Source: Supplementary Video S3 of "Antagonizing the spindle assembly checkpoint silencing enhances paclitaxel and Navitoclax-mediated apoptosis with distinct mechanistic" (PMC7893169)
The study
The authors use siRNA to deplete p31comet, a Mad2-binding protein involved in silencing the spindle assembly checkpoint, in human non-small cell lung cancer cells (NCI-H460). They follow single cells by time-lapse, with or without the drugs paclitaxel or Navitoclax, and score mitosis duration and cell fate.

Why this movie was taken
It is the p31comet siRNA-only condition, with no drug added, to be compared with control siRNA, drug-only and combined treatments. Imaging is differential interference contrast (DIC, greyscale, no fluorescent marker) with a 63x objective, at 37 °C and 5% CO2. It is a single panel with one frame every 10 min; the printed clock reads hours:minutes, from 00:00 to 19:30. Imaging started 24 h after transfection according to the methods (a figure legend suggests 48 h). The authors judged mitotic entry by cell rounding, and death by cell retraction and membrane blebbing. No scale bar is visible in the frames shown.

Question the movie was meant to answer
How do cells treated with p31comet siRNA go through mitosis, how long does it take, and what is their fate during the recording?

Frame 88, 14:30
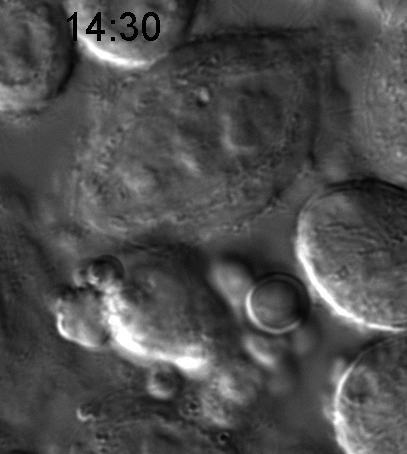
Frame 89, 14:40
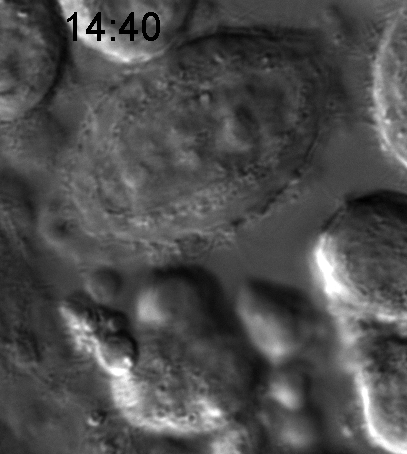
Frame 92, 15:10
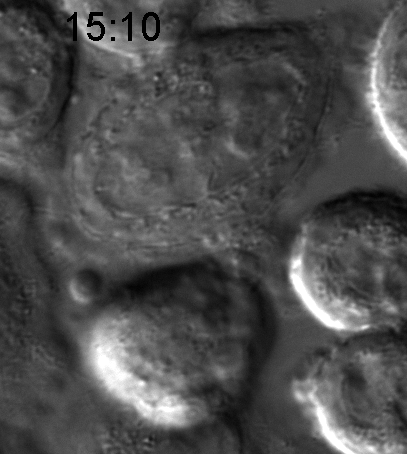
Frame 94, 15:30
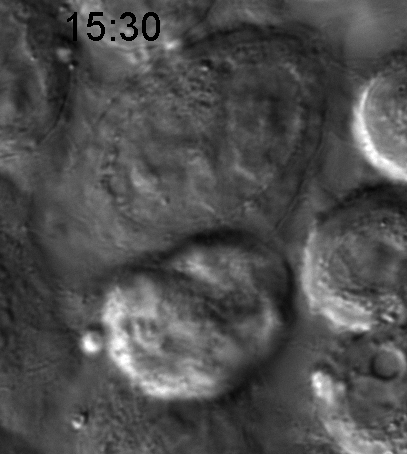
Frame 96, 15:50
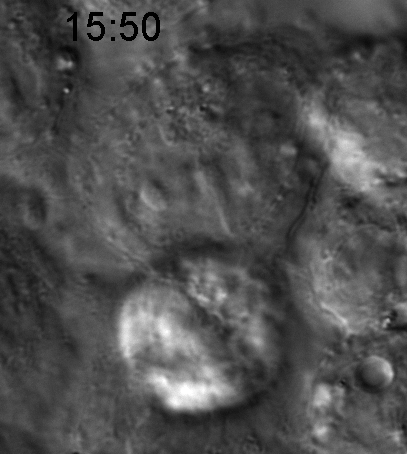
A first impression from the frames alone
Blebbing cell re-consolidates, and its refractile mass later fades next to or within a smooth, coherent cell. Seen: dozens of lobes at 13:40 to 14:30 merge into a nearly smooth dome by 15:10. The body becomes strongly refractile by 17:10 to 17:40, then by 18:10 a smooth contour and two round vacuole-like bodies enclose or overlie it. Refractility falls to a small patch by 19:30, inside or beside a broad cell with ordinary-looking texture. Inference: three processes fit, namely secondary necrosis, recovery after blebbing (anastasis) or a living neighbour covering and engulfing the corpse. Engulfment would explain a bounded living cell, round compartments and the waning mass together. Cancer cells are known to be able to engulf neighbours and apoptotic bodies.

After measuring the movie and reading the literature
Blebbing dead cell smooths over, then fades
After one daughter cell died by violent blebbing, its lobes drew together into a smooth bright body that later faded beside a clearer smooth-edged area, which is most likely the known late course of a dead cell in culture, although a living neighbour covering it cannot be ruled out.

What could not be tested comes first. There is no dye, label or z-stack, so neither membrane rupture nor engulfment can be shown, and the strong fade occurs in one of the two corpses measured.

A cell that dies by apoptosis in a dish, with no macrophage to remove it, does not stay a cluster of blebs. The lower daughter (one cell) starts blebbing between 13:20 and 13:30, is a cluster of lobes until about 14:30, and by 15:00-15:10 a single rounded body occupies the site. Between 14:10 and 15:00 identity rests on position; from 15:00 to 17:50 continuity is good.

The body becomes brightly refractile. Its bright area peaks at 5841 px at 17:10 and falls to 722 px at 19:30, with no matching change in overall brightness or texture. Counting bright and dark departures together the fall is smaller, 52%. At 18:10 a smooth rim with two round bodies appears where the corpse had been. The observation is confirmed, but DIC brightness is not mass.

The first reader favoured engulfment because it would join the smooth border, the round compartments and the waning mass. The Navitoclax movie S5 weakens that. Its upper-right dying cell also becomes a smooth double-edged oval with round bodies, with no cell seen spreading over it, and later has a clear cap beside a granular mass. In all, 4 of 4 blebbing cells followed for at least an hour became smoother (1 here, 3 in S5, one of uncertain identity). These features do not need a host. Against this reading, the S5 corpse lost only 19% of its contrast area by 8.7 h. The other four movies end too early.

The best account is post-apoptotic consolidation followed by probable secondary necrosis (about 60%). A living neighbour covering or engulfing the corpse remains possible (about 28%): the left border is unclear and the change at 18:00-18:10 is abrupt, though no advancing edge was found. Recovery is unlikely (about 8%), and focus or mistaken identity alone about 4%.

The source paper prints this cell at 13:40 and 19:20 with arrow '1' as post-mitotic death, without comment on the change of form in the passages read; Figs 1-3 do not address it. The nearest known study describes the same order, blebbing, fusion of apoptotic bodies, then secondary necrosis with loss of mass. What remains is one further example. The practical point is modest: a smooth outline late in a DIC movie is not by itself evidence that a blebbing cell survived.

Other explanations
1. A living neighbour covers or engulfs the corpse: about 28% (internalisation about 13%, overlap or underlap about 15%). For: crowded layer, no clear left border, flat neighbours adjoin the corpse at 16:40-18:00, ordinary-looking texture and granules at 19:00-19:30, abrupt change at 18:00-18:10, fade stronger than in the measured S5 corpse. Against: no advancing edge or cup, no host nucleus identified; similar contour and round bodies without a visible host in S5.
2. Recovery after blebbing (anastasis or blebbishield reassembly): about 8%. For: lobes coalesce, final texture ordinary-looking; rebuilding cells from apoptotic bodies is published. Against: hours of strong refractility after consolidation, and no visible nucleus, lamella or division.
3. Focus, geometry or mistaken identity as the whole explanation: about 4%. For: defocused frame 86, weak continuity in steps 86-90, DIC is not a mass measure, saturation, measure-dependent fade. Against: stable median and texture, good continuity in steps 91-107, a fall spread over many frames.

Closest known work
PMC6994697 (opened), nearest: label-free time-lapse in prostate lines; blebbing, fusion of apoptotic bodies, then secondary necrosis with steep loss of mass. Same order of events; differs in cell line, treatment, and calibrated phase with caspase and PI signals. What is left as new here: only one more example, in p31comet-depleted H460 cells, without the dye evidence.
PMC5216131 (opened): apoptotic blebbing progressing to swelling and ballooning through DFNA5 cleavage. Similar sequence; macrophages and 293T cells, and no gasdermin was measured here.
PMC4876976 (opened): cancer cells rebuild 'blebbishields' from apoptotic bodies and resume growth. Same coalescence; viability and later growth are shown there, not here.
PMC6695441 (opened): 21 normal tissue lines engulf dead cells, and cancer cell cannibalism is discussed. Same class as rival 1; uses labelled mixed populations.
PMC12401683, PMC6288192, PMC4979437, PMC6170572: search openings only, not opened.

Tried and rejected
- Automatic tracking of the smooth edge: usable on the right only and jumps between frames; no claim of swelling in area.
- Search for an advancing neighbour edge on rays to the left and below: none found, bright signal spreads outward instead; sensitivity to a thin edge not shown, so only weak evidence.
- Matched fade test in S5: came out against a general fade (19% fall by 8.7 h against 52% by 6 h in the main movie, same rule) and lowered the main probability.
- Lamp, display or global focus change: rejected.
- Smooth outline read as proof of recovery: rejected, because the S5 upper-right cell also becomes smooth and remains a refractile compact body for more than 5 h.
- S1, S2, S4 and S6 as negative controls: rejected, they end too early.

